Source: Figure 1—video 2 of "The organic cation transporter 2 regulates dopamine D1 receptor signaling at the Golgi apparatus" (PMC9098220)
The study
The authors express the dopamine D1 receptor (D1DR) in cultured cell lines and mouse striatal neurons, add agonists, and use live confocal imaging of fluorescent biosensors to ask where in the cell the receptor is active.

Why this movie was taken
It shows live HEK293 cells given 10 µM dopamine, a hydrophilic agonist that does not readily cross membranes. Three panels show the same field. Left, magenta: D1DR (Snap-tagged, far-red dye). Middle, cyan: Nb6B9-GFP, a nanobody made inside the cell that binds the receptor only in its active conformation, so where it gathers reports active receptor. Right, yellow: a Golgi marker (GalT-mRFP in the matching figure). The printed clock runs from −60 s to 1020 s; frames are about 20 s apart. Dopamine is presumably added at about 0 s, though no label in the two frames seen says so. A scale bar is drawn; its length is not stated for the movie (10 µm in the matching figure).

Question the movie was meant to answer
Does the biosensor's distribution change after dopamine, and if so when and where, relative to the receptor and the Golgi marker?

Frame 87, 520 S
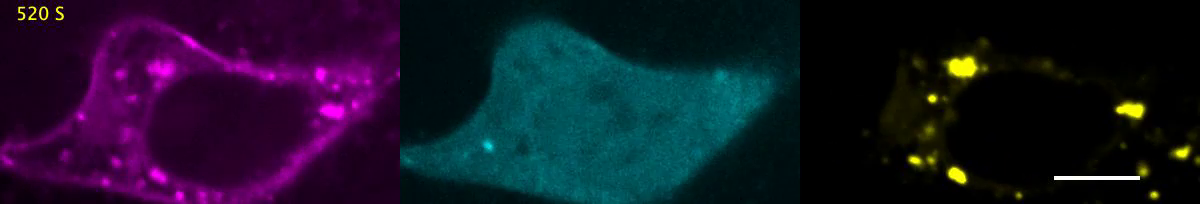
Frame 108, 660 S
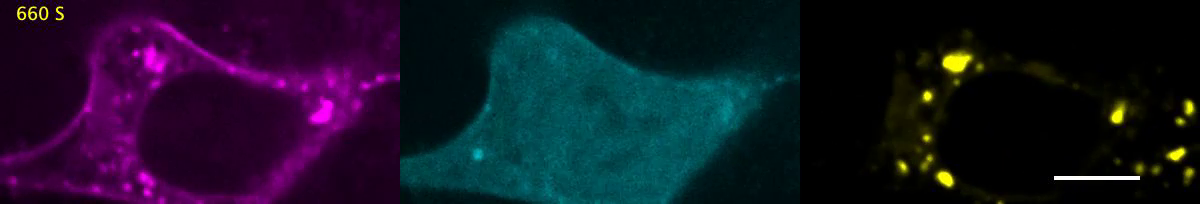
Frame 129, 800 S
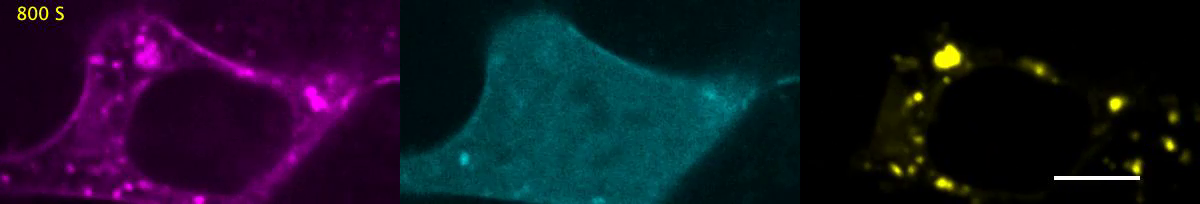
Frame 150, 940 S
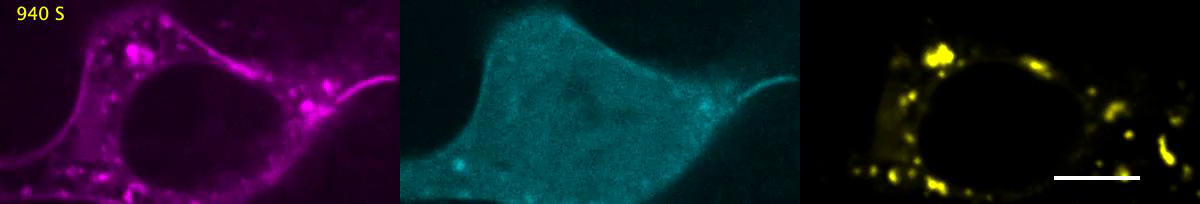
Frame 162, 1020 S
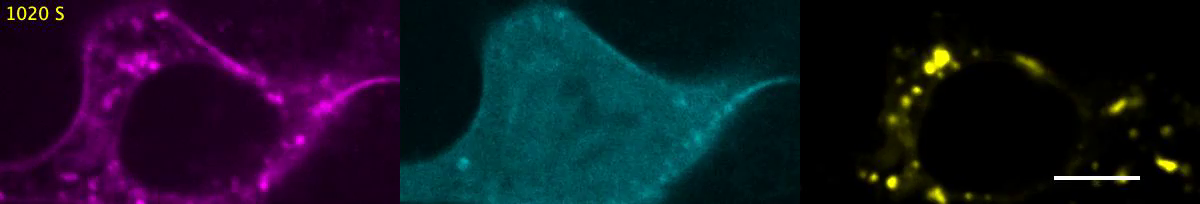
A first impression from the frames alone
A long GalT-marked structure appears under the upper membrane during the late Nb6B9 return. From about 680-740 s to the end, a stretched GalT body becomes distinct along the upper nuclear flank, where only faint marker was visible before. It lies at about the same place as the brightest stretch of the D1DR-lined upper edge, where Nb6B9 recovers at 700-880 s. The notes read that recovery as plasma membrane activity and do not mention this body. Three readings are possible: Golgi-derived membrane delivers fresh receptor to the surface beneath it; part of the edge signal comes from a receptor-rich GalT compartment pressed against the membrane; or a changed section brings both into view together. The first would explain resensitisation and the second would weaken the claim of no Golgi activation. The overlap and timing are seen; the causal link is a guess.

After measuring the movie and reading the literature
Golgi-marked body sharpens near the cell edge
In one cell, a faint Golgi-marked body between the nucleus and the cell edge becomes sharp and bright late in the movie, but the active-receptor signal at that edge had already begun to return and is just as strong beside the body, so there is no good sign that the body caused the return.

Untested first: with one plane, one cell and one body, neither depth nor cause can be shown, and no other movie repeats HEK293, dopamine and a Golgi marker together. The one available test for a whole-field section change came out against it.

What is seen: the 164 frames hold 55 exposures. A faint elongated GalT smear sits on the upper nuclear flank minutes before the stated start. Between 713 and 793 s its peak rises from 40 to 196 grey levels while its half-maximum area shrinks from 372 to 76 pixels; it later saturates. It comes to coincide across the edge with the receptor peak, and receptor signal there rises from 163 to 200. So overlap of GalT and receptor is real, subject to unmeasured mRFP spillover into the far-red panel.

Does the body explain the returning Nb6B9, the sensor of active receptor? Nb6B9 excess over the body goes from 0.03 to 0.13, then 0.18, before GalT brightens, and a remote edge with no body goes from 0.06 to 0.17. Late on, the GalT-poor stretch just left of the body is as bright as the body stretch, which wins in only 8 of 15 exposures. Exposure-to-exposure changes do not rise together (-0.24, p=0.19). Interior GalT spots have Nb6B9 contrast of 0.03-0.06, while the measure gives 0.26-0.32 in movies where the Golgi pool is active.

Measurements against this reading: the body stretch exceeds the right stretch in 15 of 15 late exposures and the far-left stretch in 9 of 10 after 850 s; Nb6B9 and GalT peaks lie within 10 pixels in 6 of 15; interior GalT Nb6B9 creeps up with time (rho 0.36, p=0.01). A small contribution from the body therefore remains possible.

Best account, inferred at 55%: this one body slid or tilted into the slice as the cell rounded (nuclear profile up by about half). Five other GalT spots did not change with it, and its summed signal rose, so in-plane movement or gathering is the main rival (35%). Golgi delivery as the cause of the return is unlikely (5%).

The paper shows this cell at 0 and 2 min only and does not discuss the event; Fig 1d plots a small late rise in HEK293 Golgi signal, and supplements to Figs 1 and 2 do not show it. The SNAP dye is of a permeable type, so receptor in a GalT body is expected. The practical point, for this cell only: a GalT body against the edge may inflate receptor intensity there and distort sensor-to-receptor ratios.

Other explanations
(a) Body moved or assembled in the plane, about 35%. For: only this body changed among 6 tracked, summed signal rises. Against: smear already there. Not separable from local z-movement.
(b) Golgi-derived delivery of receptor drives resensitisation, about 5%. For: D1DR rises with GalT. Against: Nb6B9 starts back about 100-150 s earlier, also at the remote edge; no carrier or fusion seen.
(c) A receptor-rich GalT body adds to the edge signal (compatible with either account of the body). For D1DR, likely (about 65%): peaks coincide across the edge and interior GalT spots carry D1DR signal, though mRFP-to-far-red spillover is uncontrolled. For Nb6B9, a main share about 7%: near-left edge without GalT is equal, and interior GalT spots have contrast 0.03-0.06 against 0.27-0.32 in HEK SKF81297 and 0.26-0.30 in HeLa dopamine. In its favour: body exceeds right stretch 15 of 15 and far left 9 of 10 after 850 s; peaks coincide in 6 of 15 late exposures, three of the last four within 2 px; interior GalT Nb6B9 creeps up. A small share is not excluded.
(d) GFP/mRFP spillover as the source of the edge cyan, under 5%: saturated interior GalT bodies have almost no cyan contrast and the cyan-positive fibre has GalT near 0.

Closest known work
PMC9098220 (opened), nearest: same movie, surface-only activation in HEK293 and a small plotted late Golgi rise; left over is the description of one body at one edge, which is not a finding by itself.
PMC3242775 (opened, passages): D1 receptor surface delivery needs a di-leucine motif, and an endocytic recycling signal supports responses to continued agonist; an ordinary endosomal route for an Nb6B9 return; no live GalT or biosensor imaging.
PMC8163392 (opened, passages): the parent SNAP-Cell 647-SiR chemistry is permeable and labels internal receptor, so D1DR signal in a GalT body is expected.
PMC7749148, PMC6639060 (abstracts only) and PMC12232300 (abstract only): internal CXCR4 communication, Golgi-to-surface GPCR transport, D1 internalisation; none describes this event. Six searches found no report of it.

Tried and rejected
Whole-field section change: tested with five other GalT tracks and image sharpness, not supported (the sharpness figure was printed too coarsely to count). Vertical-column kymograph mixed nucleus and cytoplasm; replaced by profiles normal to the edge. Spot contrast beside the edge not used because its ring leaves the cell. The 0.75 correlation is a shared time trend, gone on differencing. Averaged offset of 19-27 px is weaker exposure by exposure: 6 of 15 coincide within 10 px. Frames around 0 s excluded for a light or display change. Yellow saturates after 900 s. My first estimate of 75% for a section change was lowered to 55%.

